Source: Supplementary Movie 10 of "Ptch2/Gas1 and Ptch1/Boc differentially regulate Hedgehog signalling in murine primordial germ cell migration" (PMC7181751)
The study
The authors ask whether and how Hedgehog signalling acts on primordial germ cells (PGCs), the precursors of eggs and sperm, using mouse embryos, embryo slices and cultured cells.

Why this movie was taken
It belongs to a set testing the non-directional motility of PGCs outside the embryo under Hedgehog agonists, antagonists or controls. Genital ridges from E10.5 Stella-GFP mouse embryos were dissociated and plated on a mitomycin-treated NIH3T3 feeder layer. Here the medium contains 40 µM tomatidine, a compound structurally similar to the Hedgehog antagonist cyclopamine but without its inhibitory activity, used as a control. GFP (green) marks PGCs; the grey background appears to be transmitted light, with somatic and feeder cells unlabelled. Single field, confocal microscope, one image every 15 min for 16 h (64 frames). No clock or scale bar is visible in the frames supplied. The paper does not identify the rod-like objects or explain the uneven background brightness.

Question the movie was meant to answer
How do the GFP-positive cells move, and do they remain visible, over the recording in tomatidine?

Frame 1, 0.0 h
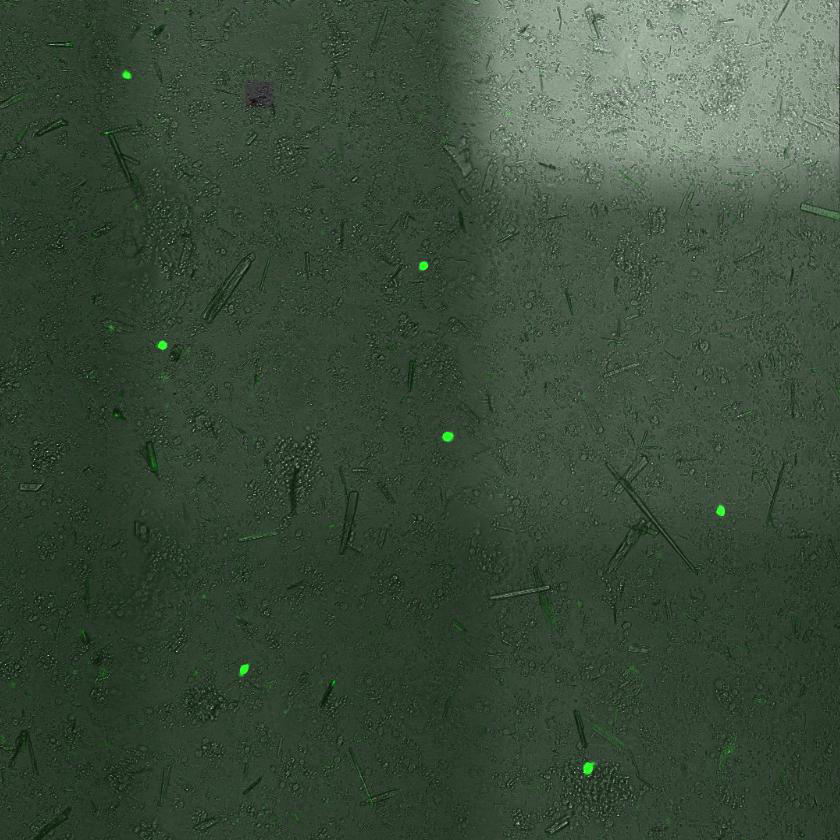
Primordial germ cells at E10.5 are finishing their journey into the genital ridges, where they will found the egg or sperm lineage. In the embryo, somatic cells provide them with adhesion, survival factors such as Kit ligand, and guidance cues. Dissociation removes that tissue layout, so this culture tests how PGCs move without an organised source of direction, on fibroblasts that mitomycin has stopped from dividing. Hedgehog ligands normally bind Patched and release Smoothened from inhibition. Cyclopamine blocks Smoothened, whereas tomatidine resembles it without that activity, so PGCs here should keep whatever Hedgehog response they have.

Seven PGCs stand out by strong Stella-GFP, scattered singly among unlabelled somatic and feeder cells, with one beside a granular cell cluster. The bright, compact signal suggests they are retaining their cytoplasm, hence probably intact membranes. Most are rounded, but one near the lower left is drawn out to points, suggesting polarisation or adhesion; a single frame cannot show whether any of them is migrating. The many rods look crystalline and could be precipitated compound, which would lower the dissolved dose, though this is a guess; the faint signal along some of them is probably scatter or autofluorescence rather than PGCs.

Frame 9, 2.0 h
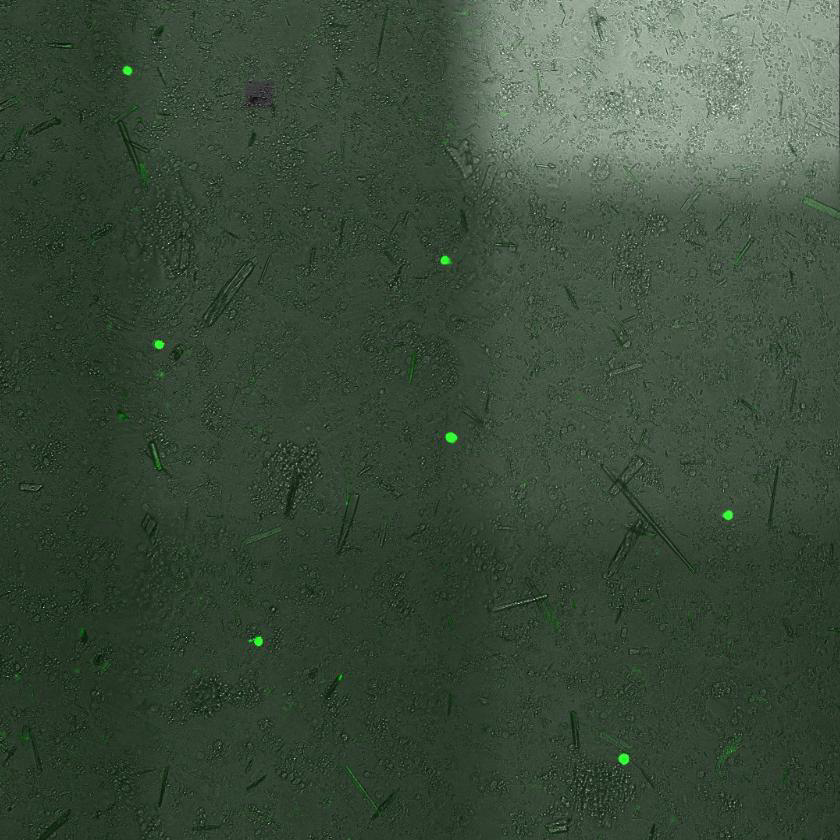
Some of the PGCs are crawling on their own, in bursts, while others stay put. Three travel roughly two to three of their own diameters. The drawn-out cell near the lower left leaves first, along its earlier long axis, which supports polarisation, then stalls from about 1.2 h with a rounded body and one thin process. The PGC by the granular cluster moves to the cluster's edge over the first hour and a half, repeatedly putting out a GFP-filled bulge on its leading side, then also rounds and pauses. At 0.5 h that bulge is almost as large as the rest of the cell, yet by 0.8 h there is a single round body again, so a PGC can look double without dividing. An upper central PGC starts later. The other four shift little more than the rods and debris do, so they may only be drifting.

The bulges suggest actomyosin-driven protrusions, possibly blebs, but 15 min sampling cannot settle that. Medium flow is unlikely, because nearby cells and rods did not travel along. The differences may reflect each PGC's adhesion or state after dissociation. All seven keep strong GFP, so tomatidine has caused no visible loss yet.

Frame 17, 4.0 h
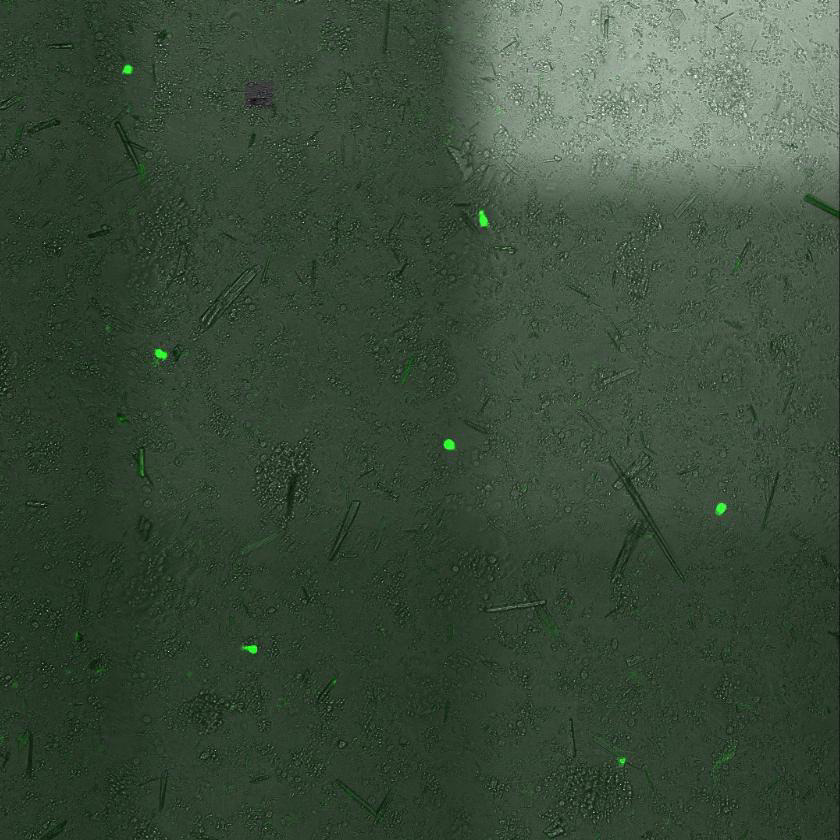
One PGC has probably died while another makes the longest run so far. The PGC that had paused at the edge of the granular cluster loses more than half of its Stella-GFP within a single 15-min step just after 2 h and about 70% by 2.5 h. What is left is first a faint ghost the size of the cell, then by 3.5 h a small condensed spot that stays in place. Loss this abrupt best fits membrane rupture and leakage of soluble GFP, followed by shrinkage of the corpse. Reporter shut-off or bleaching would be slower, and the other six stay bright, but without a death marker a shift out of focus is not excluded. Dissociation stress could explain the loss, as could the treatment; one cell cannot tell.

The upper central PGC travels about five diameters, fastest up to about 3.2 h, with a bulge on its leading side, then slows and stretches out, perhaps reorienting. The lower-left PGC extends one way, then the opposite way, with little net gain, consistent with unstable polarity without guidance. The left and right-hand PGCs now deform and shift about a diameter, so they are not merely drifting; the left one is two-lobed at 4.0 h.

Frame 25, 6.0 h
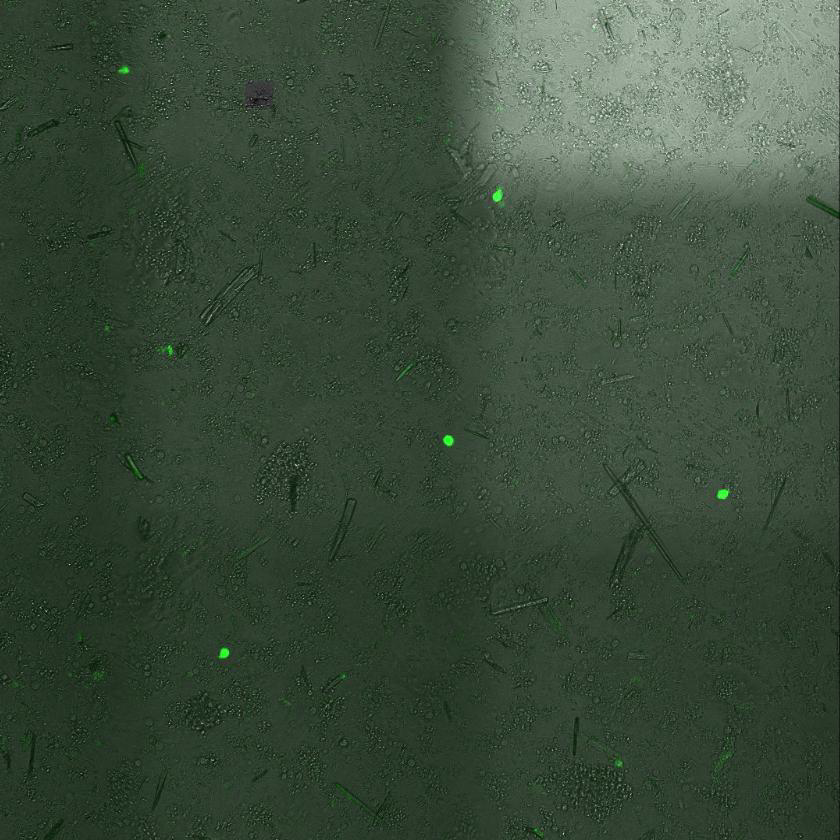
PGCs are still being lost, while the survivors keep wandering slowly. The left PGC is still bright at 4.2 h and by 4.5 h, one 15-min step later, only about a third of its signal is left as a dim remnant that stays there, probably rupturing like the cell at the cluster. Its earlier deformation, which I read as motility, may therefore have been blebbing before death. The upper-left PGC is smaller and dimmer from about 5.2 h, keeping only part of its Stella-GFP, so it may be shrinking or leaking, although loss of focus is possible. Since the other four stay bright, bleaching is unlikely; isolation from somatic survival signals or a treatment effect could explain the losses.

The upper central PGC resumes at a slower pace, gaining about two and a half diameters and trailing a small GFP-filled tail near 5.8 h, probably a rear still adhering. The lower-left PGC moves about two diameters away from the field's centre, mostly after 4.8 h, stretching and then rounding. The right-hand PGC creeps about one diameter; the central one barely moves.

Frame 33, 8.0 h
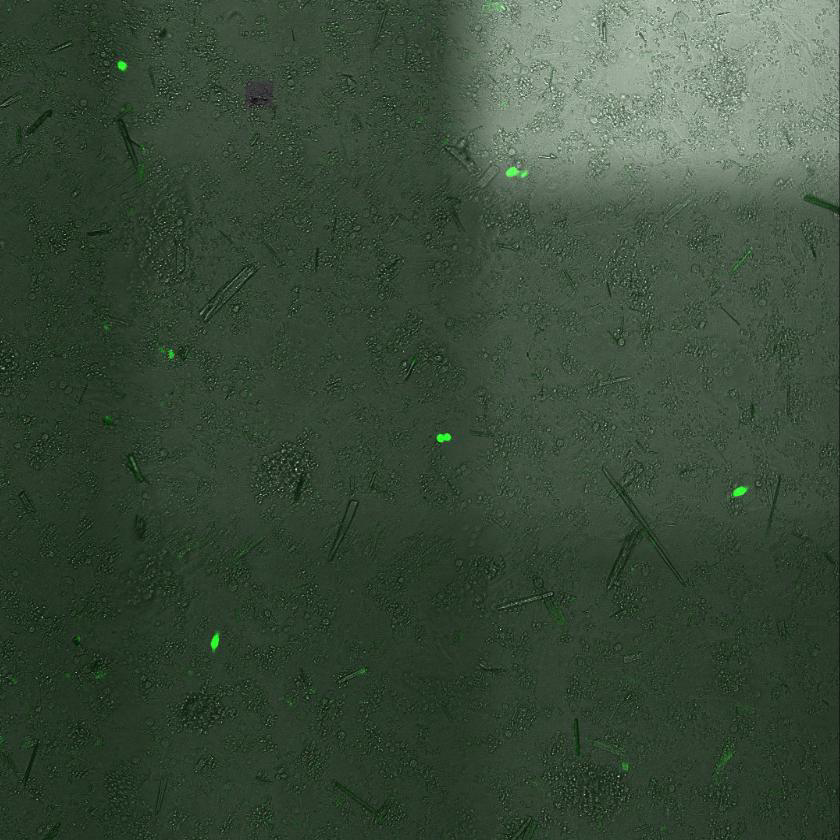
The central PGC may have divided. It is one rounded body until about 7.2 h, becomes notched at 7.5 h, and by 7.8 h two smaller, similarly bright bodies touch where it lay, still paired at 8.0 h. Equal sharing of Stella-GFP fits mitosis better than fragmentation, and PGCs are known to double about every 12.6 h between E9.5 and E12.5 (PMC5301161), while mitomycin was used only on the feeders. However, no DNA marker confirms it, and the PGC at the granular cluster earlier looked double and became single again, so a large bleb is possible. This cell was rounded from the start, so mitotic rounding alone cannot explain its long immobility.

The upper-left PGC regains strong, compact GFP between 7.5 and 8.0 h, so its earlier dimming was probably a focus shift, not leakage. No further losses occur.

The upper central PGC advances over one diameter by 6.5 h, stalls until about 7.2 h, then turns sideways. By 8.0 h a separate-looking GFP lobe lies ahead of it, perhaps a large bleb or a shed fragment. The right-hand PGC creeps under two diameters and elongates along its path, while the lower-left PGC swings its long axis roughly ninety degrees, again unstable polarity.

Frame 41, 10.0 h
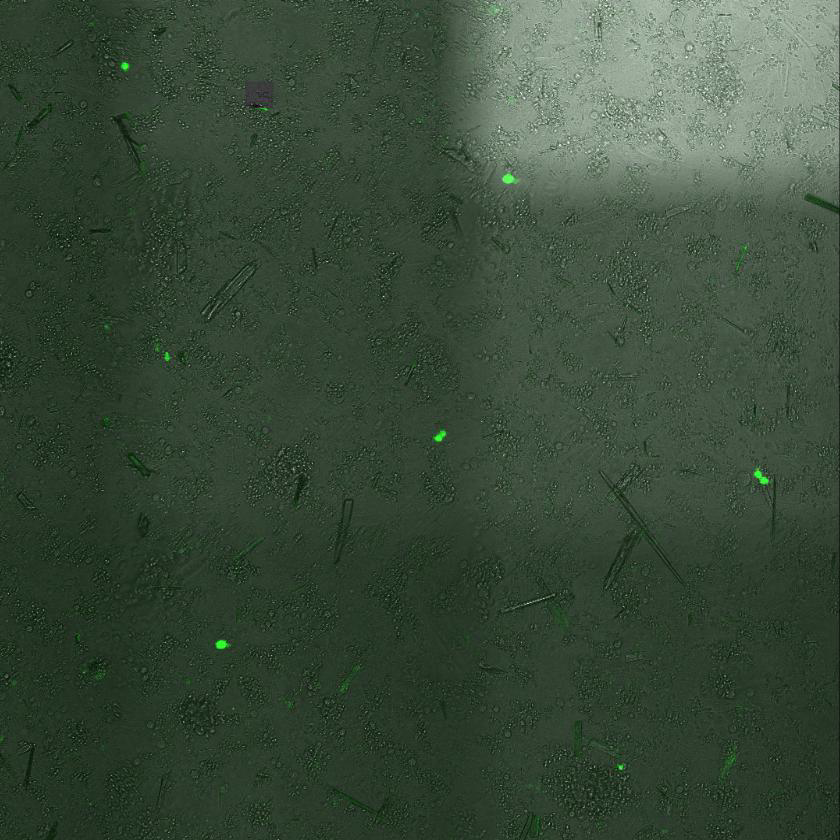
The right-hand PGC has probably divided, and this time more of the sequence is visible. It crawls on for roughly two diameters, draws in its elongated ends, is round by 9.0 to 9.2 h, and by 9.8 h has become two similarly bright, touching bodies. Rounding and equal sharing of Stella-GFP fit mitosis and suggest that motile PGCs can still cycle in tomatidine, though DNA is unlabelled. The central pair stays together but fades by roughly 40% between 8.5 and 9.5 h, then partly recovers by 10.0 h. The upper-left PGC dims and recovers over nearly the same period, so both probably leave focus rather than leak. The persistence of two lobes for over two hours favours daughters over a brief bleb; they may still be adherent or joined by a cytoplasmic bridge.

The upper central PGC's separate-looking lobe is gone by 8.2 h, so it was more likely a retracting bleb than a shed fragment. Lobes form again later, yet the cell gains under a diameter, so protrusion is not producing traction. The lower-left PGC moves about one diameter, rounds up and partly returns. No further PGC is lost.

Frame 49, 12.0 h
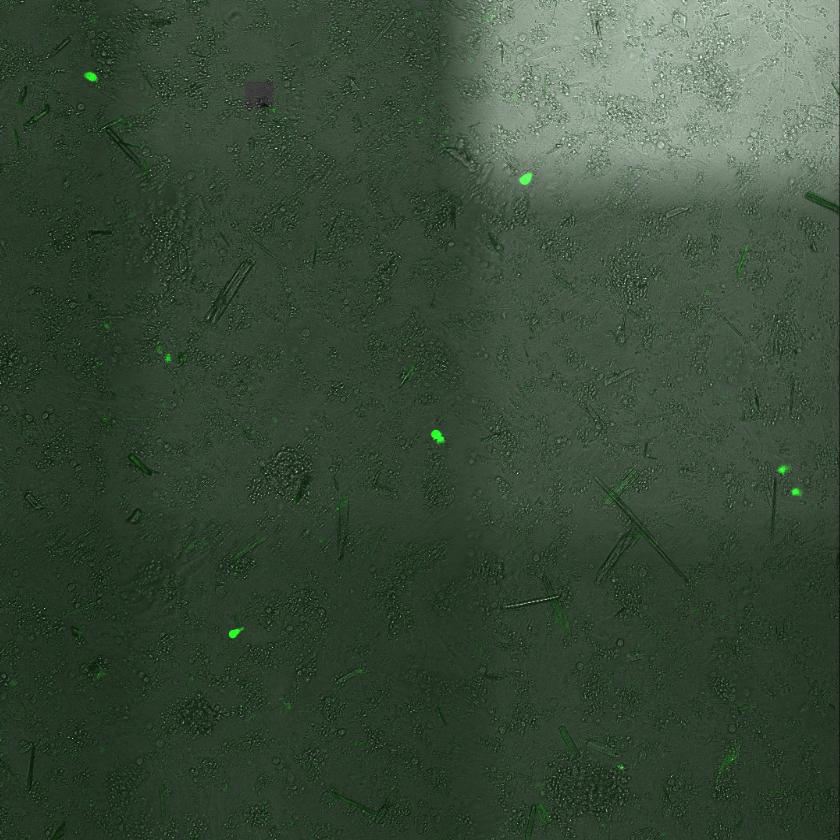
The right-hand daughters have separated and are both crawling, which strengthens the case for division over fragmentation. They pull apart between 10.2 and 11.0 h, leaving a clear gap, then travel the same way and are about three cell diameters from their starting point by 12.0 h. Their near-constant spacing could reflect inherited polarity or shared tracks on the feeder cells, but this is a guess; flow is unlikely because the adjacent rod stays put. The central pair remains attached and swivels by roughly a quarter turn; its lobes now look unequal, perhaps through overlap, so division there is less secure.

The long-stationary upper-left PGC starts moving after 10.5 h and steadily covers about three diameters while elongating, so PGC immobility here can be a reversible state. The lower-left PGC advances over one diameter behind a pointed leading process, and the upper central PGC regains slow progress, mostly after 11.0 h. Intact PGCs all stay bright, so no new death is evident.

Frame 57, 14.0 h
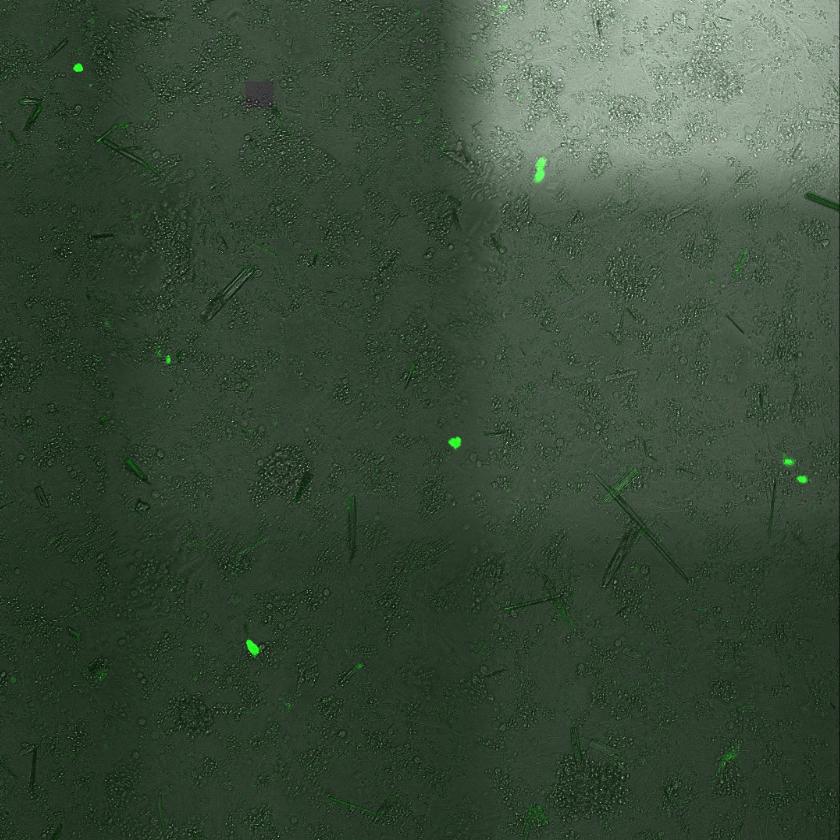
The upper central PGC may be dividing, the third possible case. It changes from an oval to an irregular, two-lobed body between 12.8 and 13.0 h, and the lobes stay joined, similarly bright and changing orientation to 14.0 h. That outlasts its earlier retracting bleb, but without clear rounding beforehand or a DNA marker, a constricted or strongly blebbing single cell remains possible.

The central pair starts to travel, covering about one and a half diameters. It puts out several small lobes from 12.5 to 13.5 h, then compacts into one knobbly body. This weakens my earlier division reading: it could be one blebbing cell, or overlapping daughters.

The right-hand sisters no longer move in step: the leading one advances until about 13.0 h, then turns back toward its sister, which argues against lasting shared polarity. The upper-left PGC crawls until 13.2 h, then rounds and stalls, while the lower-left one rounds, turns and moves off after 13.2 h. No further PGC loses its GFP.

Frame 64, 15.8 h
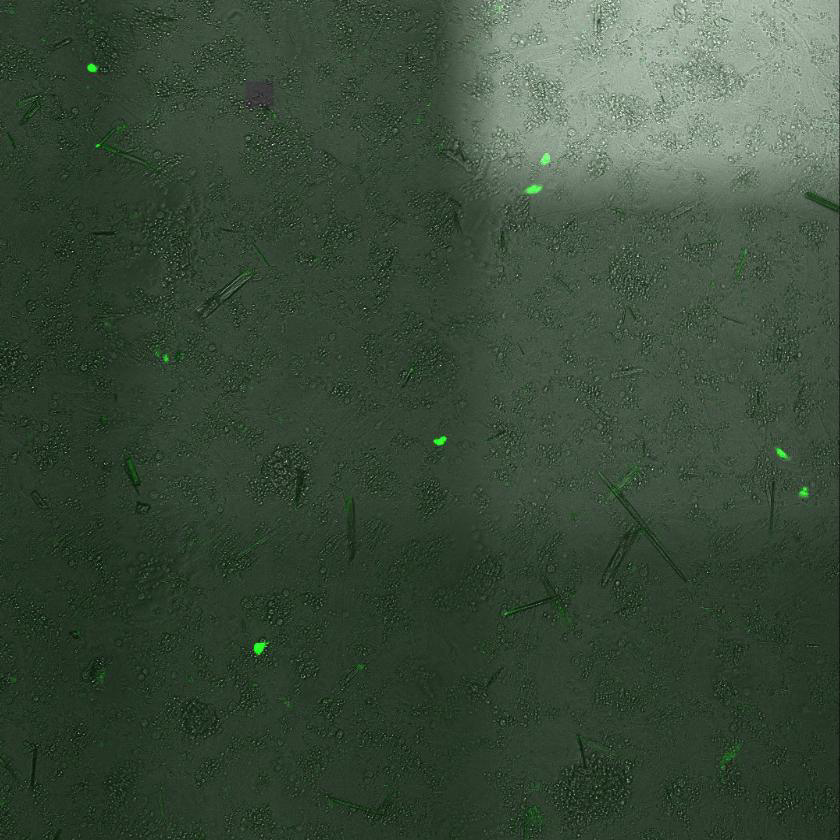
The upper central PGC has now very probably divided, making it the second well-supported case. The neck between its two lobes narrows by 14.5 h, a gap opens between 14.8 and 15.0 h, and by 15.8 h two similarly bright cells lie over two diameters apart. Both stay bright and change shape independently, which argues against one blebbing cell or a dying fragment.

The right-hand sisters also move apart, roughly doubling their spacing. Both pairs could be separating through contact repulsion or simply through independent wandering. The lower right-hand sister becomes lobed at the end, perhaps blebbing. The central PGC travels about one diameter as a single body, so its earlier division remains unconfirmed. The upper-left PGC resumes crawling, mostly after 15.0 h, while the lower-left one mainly changes shape.

Two early losses and two likely divisions leave seven bright bodies, as at the start. In tomatidine, then, most of these PGCs survive, and some cycle and move intermittently without a common direction; whether Hedgehog signalling drives this needs the other treatments.

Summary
Primordial germ cells (PGCs) taken out of the genital ridge keep the machinery to polarise, protrude and crawl, but here they lack organised guidance. Stella-GFP shows seven at the start. Three crawl within 2 h, and the upper central cell covers about seven diameters by 4 h. Others stay put or wander: the lower-left cell repeatedly reverses, while the upper-left cell moves little until after 10.5 h. Intermittent GFP-filled bulges suggest actomyosin-driven protrusion, though some produce little progress.

Two PGCs lose most of their GFP abruptly, one just after 2 h and one between 4.2 and 4.5 h, probably through membrane rupture. Two others probably divide: the right-hand cell around 9.8 h, and the upper central one between 12.8 and 15.0 h; their daughters separate and move. The central cell's two-lobed phase from 7.8 h remains ambiguous, since another PGC looked double at 0.5 h and became single again. Losses and likely divisions balance, leaving seven bright bodies at 15.8 h.

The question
The movie answers it partly. PGCs move individually, in bursts, at very different rates and without a common direction, as the 0.0, 4.0, 8.0, 12.0 and 15.8 h frames show. The upper central lineage ends roughly a dozen diameters from its start, whereas the central body has a net shift of less than one. Five of seven original PGCs, or their likely daughters, remain bright; the left cell is a dim remnant from 4.5 h, and the cell by the granular cluster from soon after 2 h. Dimming alone is not death: in the authors' solvent-control movie one PGC fades over hours and brightens again, and two do so here, but neither lost cell recovers. The rods are not seen in the other five culture movies, so some tomatidine may have precipitated, leaving the dissolved dose uncertain. Seven cells in one field, without a death marker or a quantified comparison with the other treatments, cannot show whether Hedgehog signalling sets this motility or whether tomatidine is harmless.

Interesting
First, the two PGCs with well-supported divisions belong to the lineages that end farthest from their starts, although much of the right-hand lineage's displacement came after division and the lower-left cell covered a longer winding path without dividing. The right-hand cell rounded up beforehand, and its daughters were crawling within about 2 h. Germ cells may suspend migration for mitosis and resume it quickly. I am fairly sure of the divisions, much less sure of any link with motility; a histone reporter and tracking of many cells would test it.

Second, both losses fell within the first 5 h, after bulging or deformation. Blebbing may sometimes precede rupture, and early death may reflect dissociation stress or missing survival signals such as Kit ligand, which supports PGC survival and motility (PMC3188585). This is tentative; add a membrane-impermeant dye or caspase reporter, faster imaging and Kit ligand.

Third, protrusion and progress were uncoupled: the lower-left cell kept changing shape and reversing, with a net shift of only about a quarter of its path by 9.2 h, while the upper central cell held a broadly steady course for about 7 h, keeping about three quarters of its path as net displacement. Intrinsic polarity or local adhesion could explain this. The contrast is clear, the cause unknown; imaging F-actin and myosin on uniform or patterned substrates would help separate them.

